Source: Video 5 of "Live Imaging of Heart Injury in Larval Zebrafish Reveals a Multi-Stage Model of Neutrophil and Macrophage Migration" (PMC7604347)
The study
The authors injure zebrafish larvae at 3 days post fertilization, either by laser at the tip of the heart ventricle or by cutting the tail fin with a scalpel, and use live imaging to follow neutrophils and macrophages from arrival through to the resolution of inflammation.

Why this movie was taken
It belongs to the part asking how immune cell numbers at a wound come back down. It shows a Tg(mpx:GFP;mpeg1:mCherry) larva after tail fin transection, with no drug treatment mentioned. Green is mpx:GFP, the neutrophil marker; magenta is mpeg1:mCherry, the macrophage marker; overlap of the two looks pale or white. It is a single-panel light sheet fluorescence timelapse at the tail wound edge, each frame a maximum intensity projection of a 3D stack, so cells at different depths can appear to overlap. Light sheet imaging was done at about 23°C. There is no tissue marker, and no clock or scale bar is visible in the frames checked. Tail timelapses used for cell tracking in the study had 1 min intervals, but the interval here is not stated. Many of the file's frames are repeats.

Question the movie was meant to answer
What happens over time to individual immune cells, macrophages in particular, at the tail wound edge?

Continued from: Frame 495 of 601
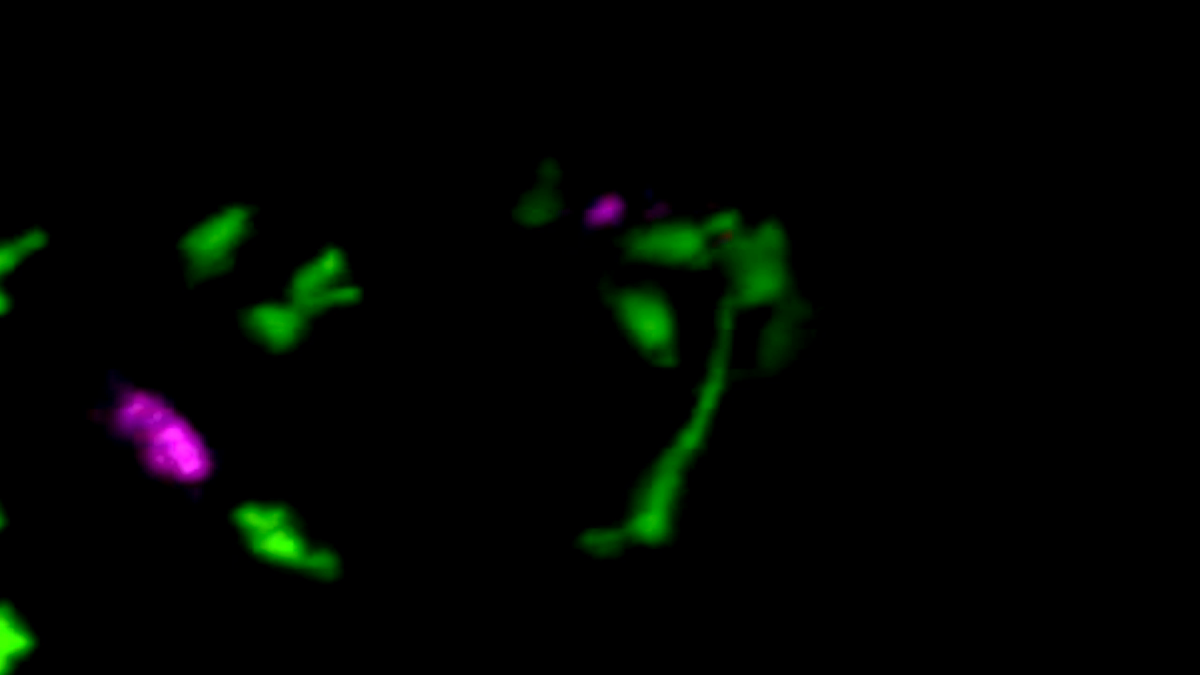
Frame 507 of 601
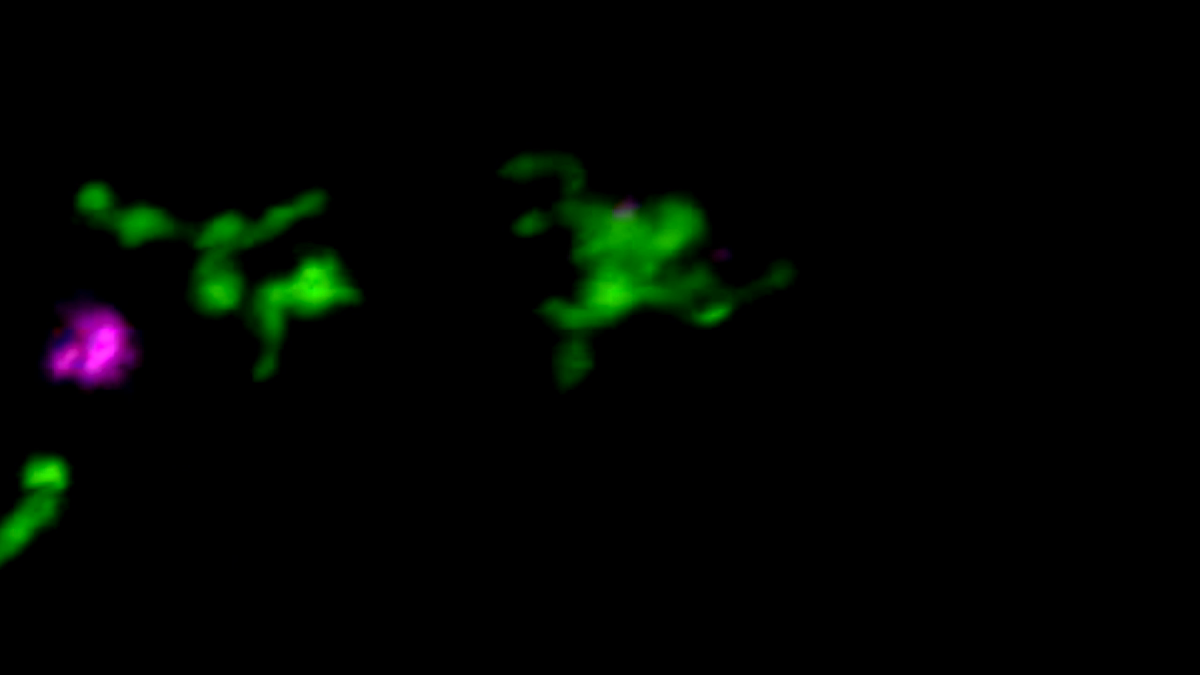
Neutrophils now gather tightly over the dead macrophage's remains. In other wounds, dying cells can trigger such swarming through signals like LTB4, and some swarms at zebrafish fin wounds are short-lived (PMC8298094), though no signal is visible here. Dispersed neutrophils close into a compact mass beneath the largest fragment, and then processes spread outward from it. The fragment comes to overlap with mpx:GFP and drops to about a fifth of its mpeg1:mCherry, ending as a small pale spot at the cluster's edge. Uptake is therefore harder to dismiss, although leakage, or displacement out of the imaged depth by the crowding cells, could give the same result. A faint mpeg1:mCherry speck remains outside the cluster.

The intact macrophage meets a neutrophil crawling up beneath it and stretches into two masses joined by a faint bridge, with marker overlap on the neutrophil's side. It then gathers back into one compact, rounded cell with the contact broken, so this was deformation rather than fragmentation or lasting engulfment. Rounding also preceded the first macrophage's death, but one brief rounding does not predict it here.

The stalled neutrophil's long tail is gone, which fits release of its anchored rear.

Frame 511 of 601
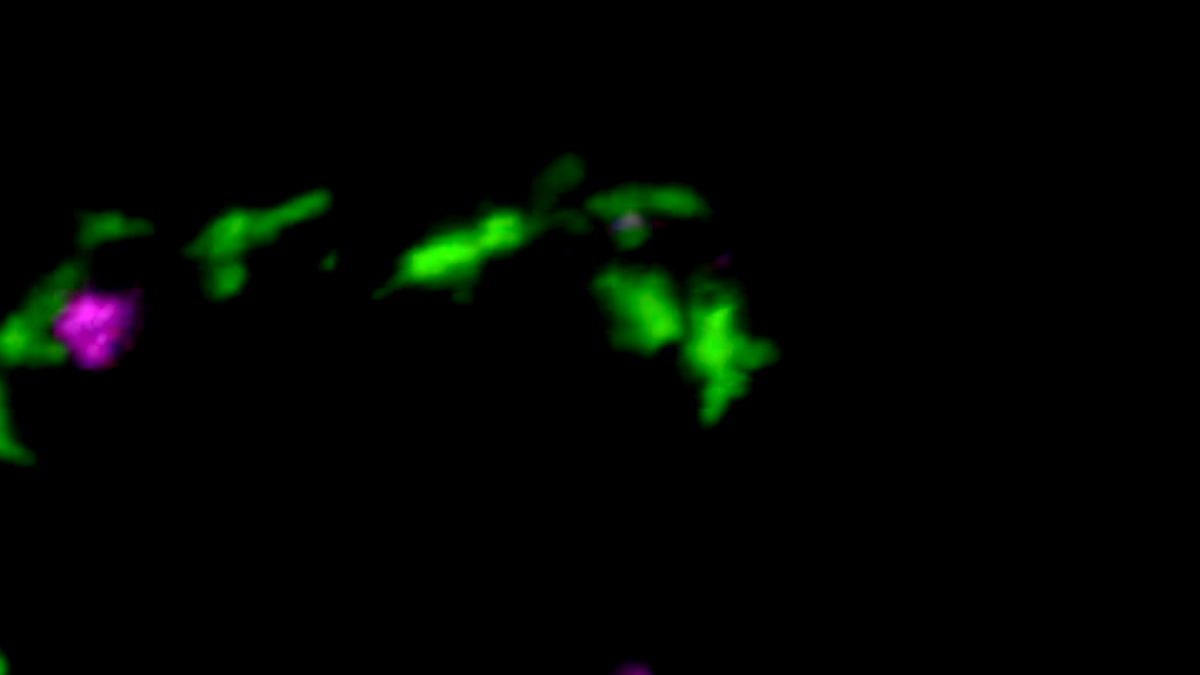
The neutrophil swarm over the dead macrophage's remains breaks up almost as soon as it formed, so whatever drew these cells together did not hold them. The compact mass resolves into separate, bright, well-shaped neutrophils: two move below the remains, one stretches toward the intact macrophage's side, and a flattened one stays just above.

They leave the largest fragment behind, almost in place, along with the faint speck. This weakens the case for uptake in my last note, since the departing cells did not carry the fragment off. Its pale signal now caps a small, rounded mpx:GFP body. This could be a neutrophil process holding it, a shed neutrophil piece or simply overlap in depth.

The intact macrophage remains compact and bright as a neutrophil presses against its side with little overlap, so this is contact without engulfment. A tiny mpx:GFP body is exposed where a neutrophil had lain; if it is the fixed one, it again escaped removal. An mpeg1:mCherry signal, possibly another macrophage, just enters the field's edge.

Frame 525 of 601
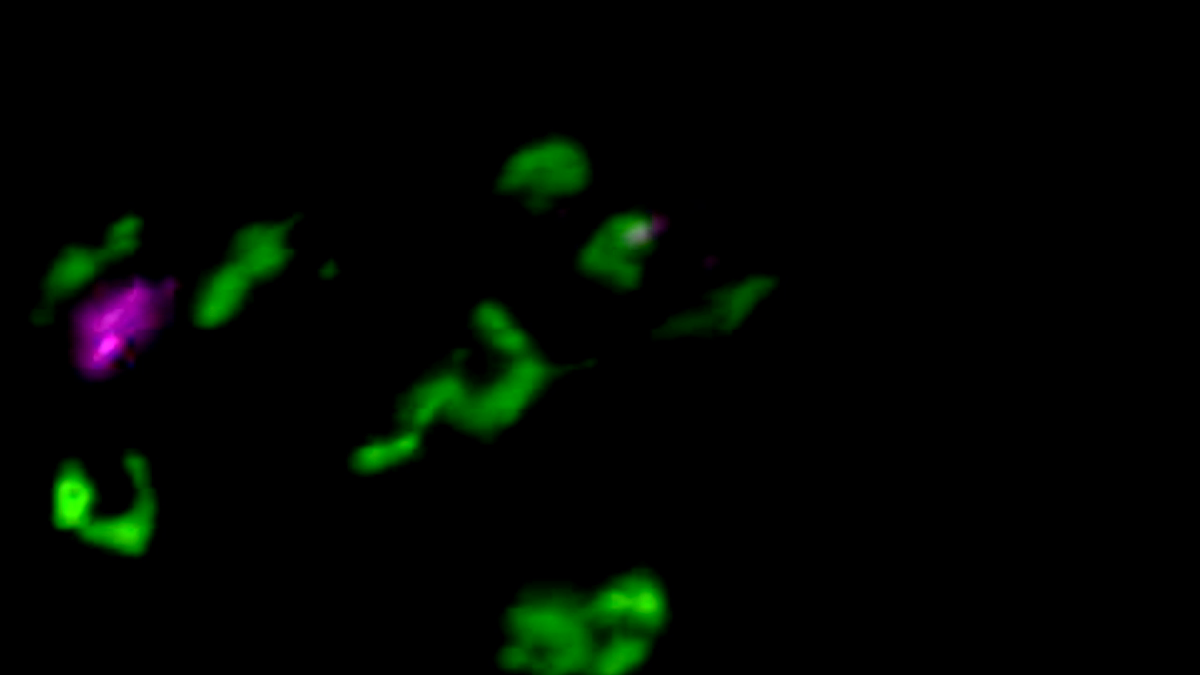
The swarm keeps dispersing, but one neutrophil stays with the dead macrophage's largest fragment, the best candidate so far for local uptake. It rounds up over the fragment while the others crawl off, so the small mpx:GFP body noted last time was probably part of this living cell rather than a shed piece. As the neutrophil covers it, the fragment's mpeg1:mCherry almost vanishes, then returns brighter than before at the cell's edge, with a bit protruding. Such a quick recovery means that the fragment had not been degraded or emptied; it more likely shifted in depth as the neutrophil handled it. The earlier dimming beneath the swarm may therefore also overstate the real loss. The lasting overlap fits gripping or partial engulfment, though stacking in depth is still possible, and the fragment has barely moved.

Neighbouring neutrophils leave quickly. One stretches into two masses joined by a thin neck as it pulls away, and others gather at the field's edge where the second mpeg1:mCherry signal briefly advanced and then vanished; whether that drew them is a guess.

The intact macrophage stays whole, lengthening slightly as neutrophils slide past. The tiny fixed mpx:GFP body still persists.

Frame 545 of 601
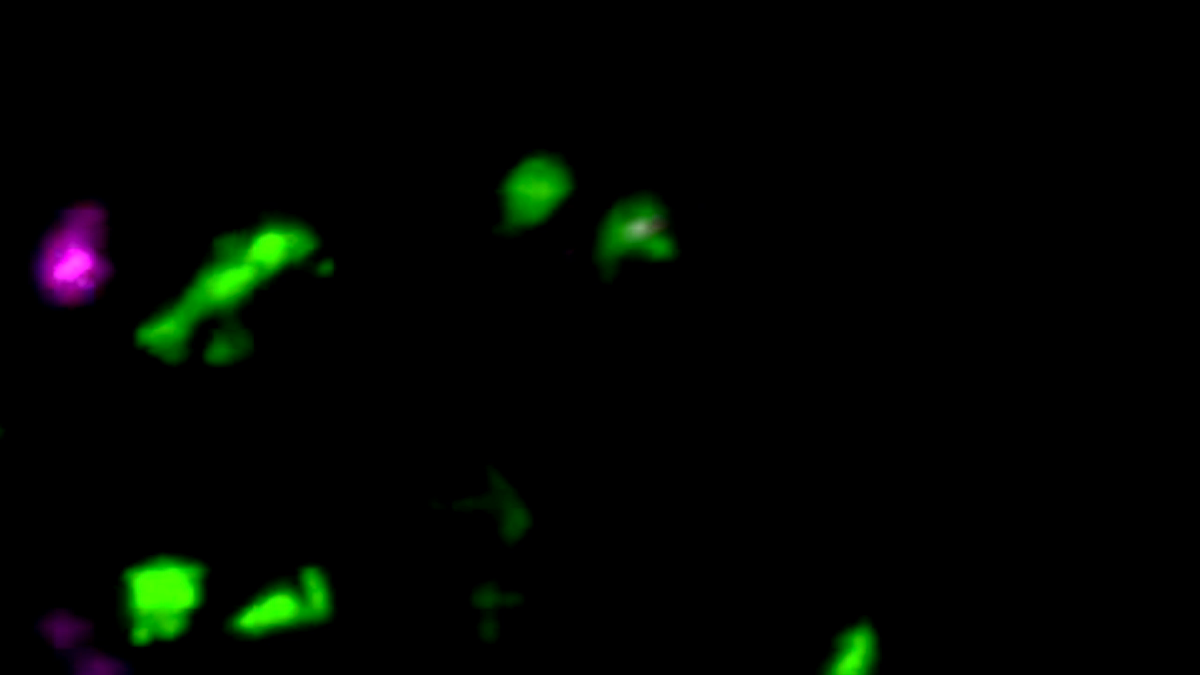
The neutrophil left with the dead macrophage's largest fragment now encloses it in projection, the best case for uptake so far but not proof. It briefly spreads thin processes, then rounds up again; the mpeg1:mCherry that protruded from its edge comes to lie inside its outline and stays there as the cell reshapes. Chance stacking is less likely after such lasting overlap, but a fragment held against the cell's upper or lower surface would look the same. The fragment keeps its marker, no lasting gap in mpx:GFP marks a vacuole around it, and the cell hardly moves, so neither digestion nor removal is shown. The last loose speck almost vanishes.

Most other neutrophils leave the area beneath the remains, with only faint mpx:GFP wisps behind. One rounded neighbour stays nearby. Covering the debris might remove a local attractant, but that is a guess.

The intact macrophage contacts neutrophils, rounds, then lengthens again and moves off free of them, so this rounding too was reversible. Faint mpeg1:mCherry in two patches enters at the field's edge, possibly another macrophage. The tiny fixed mpx:GFP body remains uncleared.

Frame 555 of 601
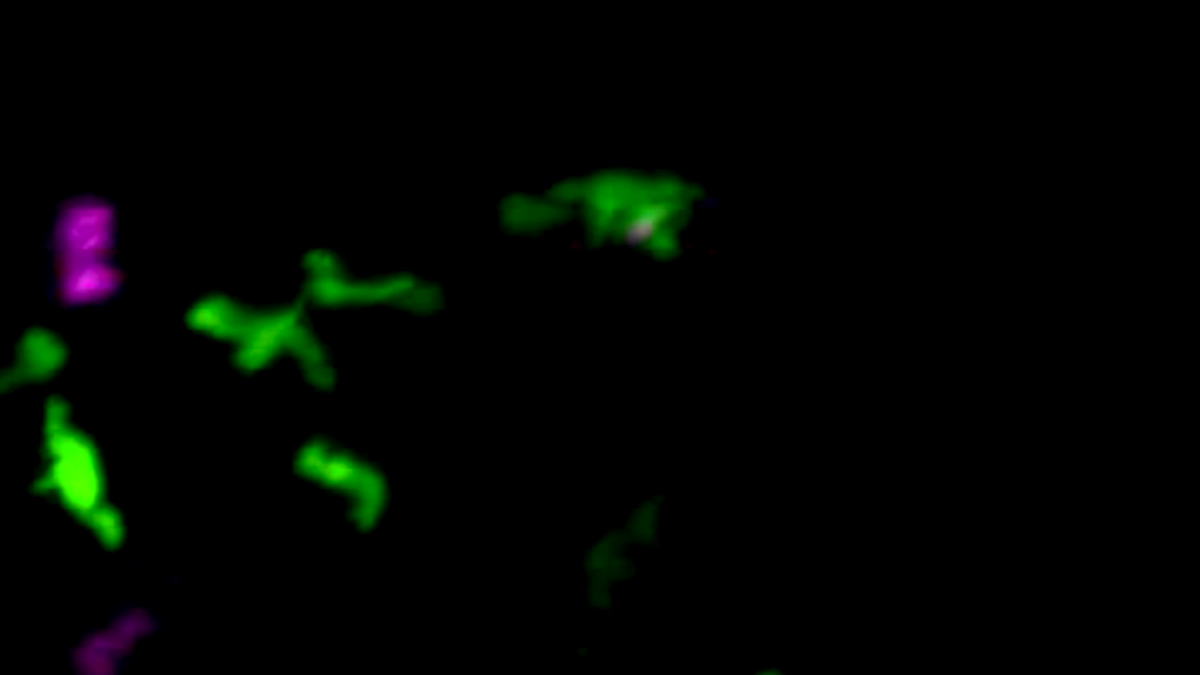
The neutrophil holding the dead macrophage's largest fragment is joined by its rounded neighbour, so the debris still seems to engage neutrophils, and my guess that covering it removes a local attractant loses support. The neighbour stretches into a chain of linked masses reaching the holder, then the two spread together, leaving a dim tail behind. The fragment stays almost in place and keeps some mpeg1:mCherry, but ends nearer the lower edge of the combined mpx:GFP signal. Uptake by the first cell remains possible but is no better supported, and which neutrophil holds the fragment cannot be told.

Two bright neutrophils near the incoming mpeg1:mCherry at the field's edge hold position, then move quickly away, which argues against attraction to it. That signal lengthens into a dim body with a process, fitting a second live macrophage. The long neutrophil separates into two branched masses joined by a thin strand, probably two cells; one covers the site of the tiny fixed mpx:GFP body. The intact macrophage becomes two-lobed but stays whole.

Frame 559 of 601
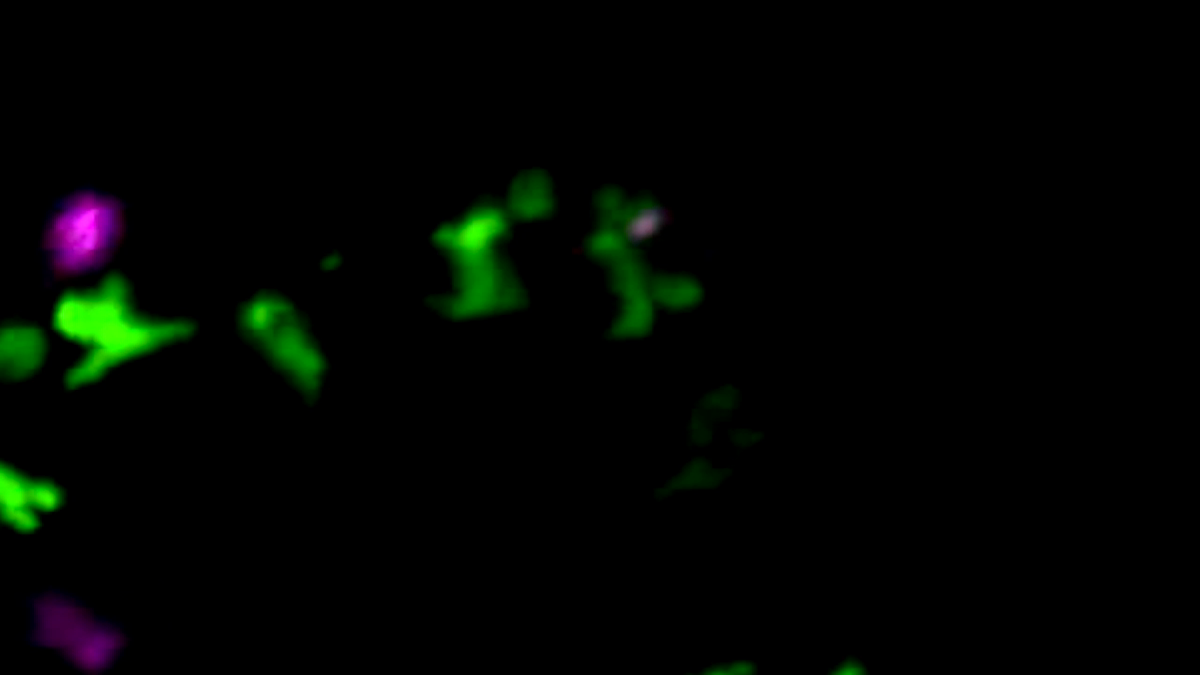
The neutrophils sharing the dead macrophage's largest fragment pull apart, and the fragment again stays behind. Their merged mass resolves into a branched cell still at the fragment and, farther toward the intact macrophage, a bright spread neutrophil with a dimmer rounded one beside it. The cell at the fragment stretches its body away, leaving the pale remnant at its far tip, partly outside the mpx:GFP outline. Gripping or partial uptake therefore fits better than full enclosure, although a phagosome held in a thin, dim part of the cell could look the same. The remnant is as bright as when it lay inside the cell's outline, so no degradation is evident.

The tiny mpx:GFP body reappears as the neutrophil covering its site moves off, so that visit did not clear it either. The intact macrophage gathers its two lobes into one oval body, another reversible deformation, while a bright branched neutrophil lies just beneath it without overlap. The second macrophage stays whole near the field's edge, shortening into a more compact shape.

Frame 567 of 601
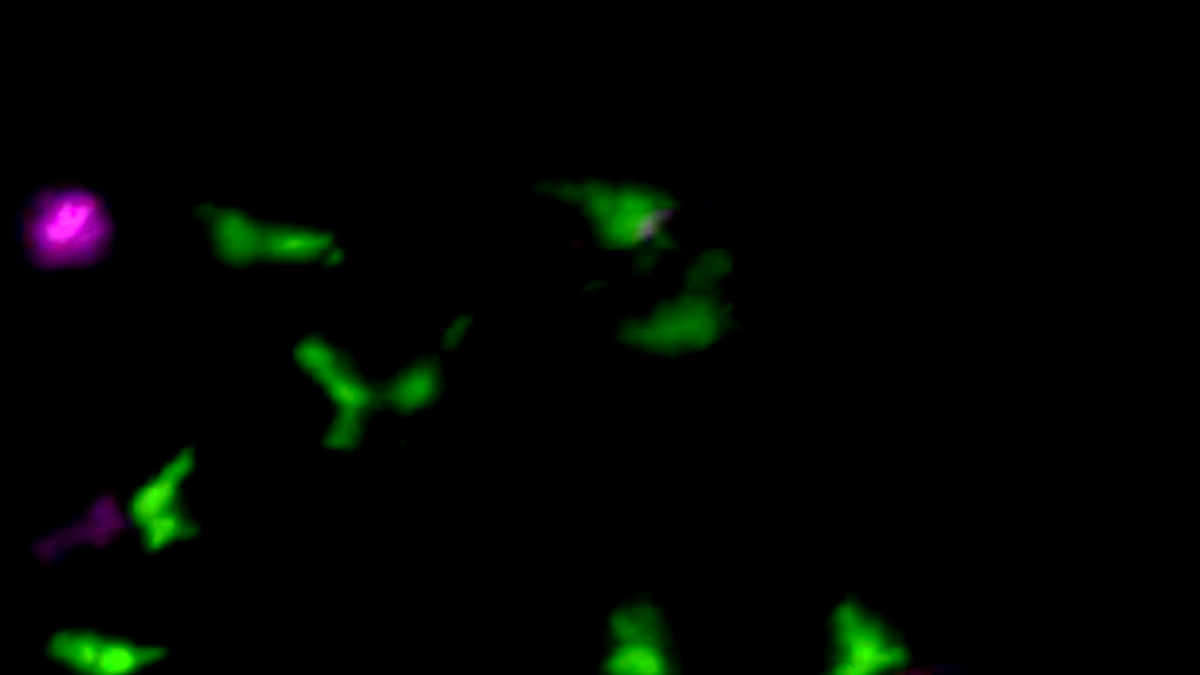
Neutrophils keep handling the dead macrophage's largest fragment without removing it. The branched mpx:GFP mass there separates: a broad, dim neutrophil lies below while a compact one surrounds the fragment, so last time's mass was probably two cells. The holder then spreads and trails a thin process, leaving the fragment at its edge, almost in place. Its mpeg1:mCherry is about a third weaker, but this fragment has dimmed and recovered before, so a small change in depth explains it as well as degradation in a phagosome or leakage.

The intact macrophage rounds up and loses its oval shape. A neutrophil touches its side with slight marker overlap, then detaches, stretching toward the tiny fixed mpx:GFP body, which is still visible at its tip. Rounding echoes the first macrophage's early death, but this cell has recovered before and stays bright and whole.

The second macrophage crawls farther into the field, lengthening behind a broad front until it meets a branched neutrophil, confirming that it is alive and motile. New neutrophils enter from the field's edge, so local traffic has not stopped.

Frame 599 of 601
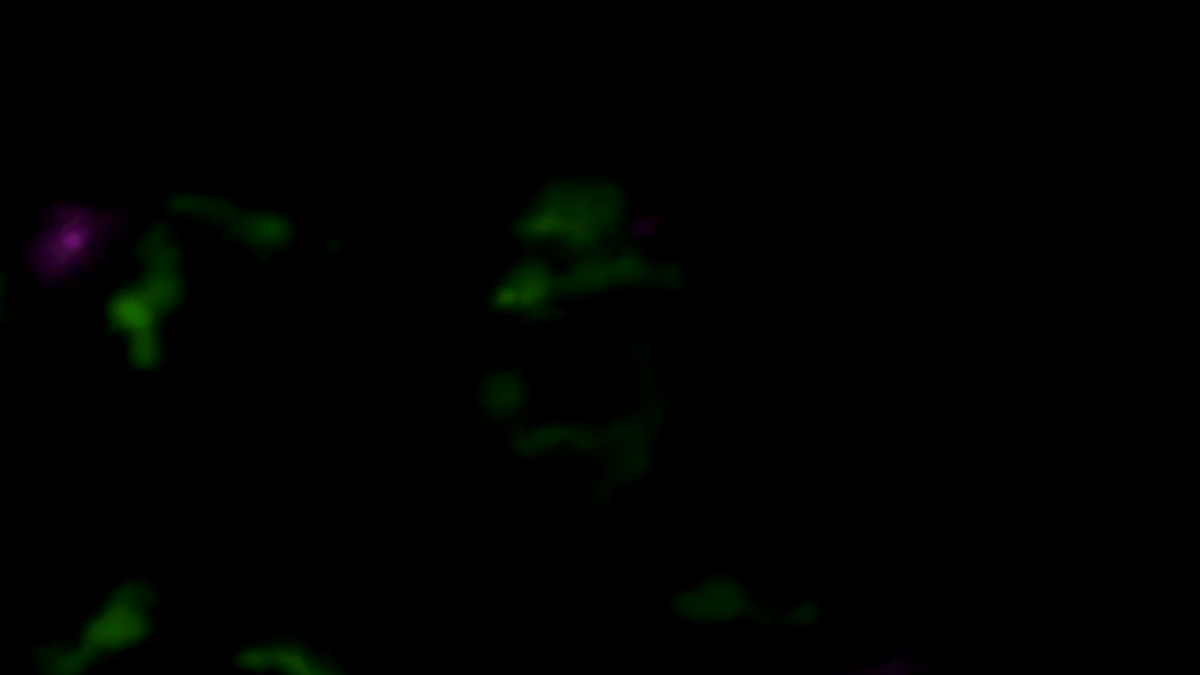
The dead macrophage's largest fragment comes free of the neutrophil that seemed to hold it, so my case for uptake no longer stands: grip or lasting contact fits better. The mpeg1:mCherry first protrudes from that cell's side, then lies outside it as the neutrophil rounds and shifts away. It remains small and almost in place, so this death leaves debris that many neutrophil visits did not clear. Neutrophils entering from the field's edge still crawl up and gather beneath it, so local inflammation has not visibly resolved. The final dimming affects every cell and is a video fade, not marker loss.

The intact macrophage stretches until a small piece looks separate, then appears compact near its former site, probably because a thin bridge contracted. The second macrophage slips past neutrophils and leaves the field. Death is therefore only one of the fates seen here, and its trigger remains unknown. The tiny fixed mpx:GFP body also persists.

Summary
The movie opens about 1 hour after tail cutting (labelled 1 hpi, 50 µm scale bar), with neutrophils (mpx:GFP) and several macrophages (mpeg1:mCherry) already present. From other work, their numbers later fall as cells leave or die. One macrophage crawls to a neutrophil that has rounded up and left two small mpx:GFP bodies (frames 97–113). The macrophage retracts its processes and rounds up by frames 117–211, then stays whole but rounded to frame 277. Neutrophils crowd onto it; it loses its outline from about frame 285, and pieces separate from about 323–341 and scatter by 379. Its mpeg1:mCherry falls to a few percent by the end, while an intact macrophage stays bright. The largest fragment hardly moves. Neutrophils repeatedly gather on it and disperse (swarm-like at 507, dispersing by 511), and one encloses it in projection around 533–551, yet a small remnant lies outside the neutrophils from about 571. Another macrophage, entering at about frame 439, crawls, deforms reversibly and stays whole; a further one enters late and leaves the field. The time between stacks is unstated. Roughly 26 stacks separate rounding from break-up, which would be under half an hour only if stacks were 1 min apart.

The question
This movie partly answers the question. It clearly shows that an individual macrophage can die at the wound edge: it rounds up (117–277), loses its outline (285–341) and breaks into lasting fragments (379). This fits apoptosis, but without a death marker the mode is unproven, as is the trigger. Death is not the only fate: one macrophage remains alive and mobile (495, 545, 599), and another moves out of the field. Neutrophils mostly crawl, cluster and disperse. One rounded and apparently shed fragments before the macrophage reached it, which could be early death; the authors mark neutrophil deaths in a companion movie with the same opening sequence, so apparently the same larva. Leaving the field does not prove leaving the wound. Engulfment of the macrophage debris is not demonstrated. One death cannot show how much dying contributes to falling cell numbers.

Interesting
1. Neutrophils crowd the macrophage after it rounds up but before its fragments separate (217–319). They could be attracted by the dying cell or help pull it apart. The rounded neutrophil beside it is another candidate, since in other fin wounds a rounded neutrophil that releases fragments can become a swarm's centre (PMC8298094). Timing is fairly certain, cause is not. Test: combine an annexin V or caspase reporter with neutrophil depletion or LTB4 blockade, and ask whether fragmentation still occurs.

2. The largest fragment outlasts many neutrophil contacts, and the nearby intact macrophage passes without taking it up (481–599). Its signal almost vanishes at frame 515 and recovers by 525, so brief dimming is not clearance. The debris may lack strong "eat-me" signals, or lie out of reach in depth. Persistence is clear, the reason is a guess. Test: follow full 3D stacks with phosphatidylserine and phagosome or acidity reporters, for longer.

3. A tiny mpx:GFP body appears at about frame 259 as neutrophils crawl past, and stays almost fixed to the end despite repeated visits. It may be a shed piece of a trailing rear anchored in tissue. I am fairly sure that it is one object, and less sure how it was shed. Test: use membrane and DNA labels with faster, higher-resolution imaging.

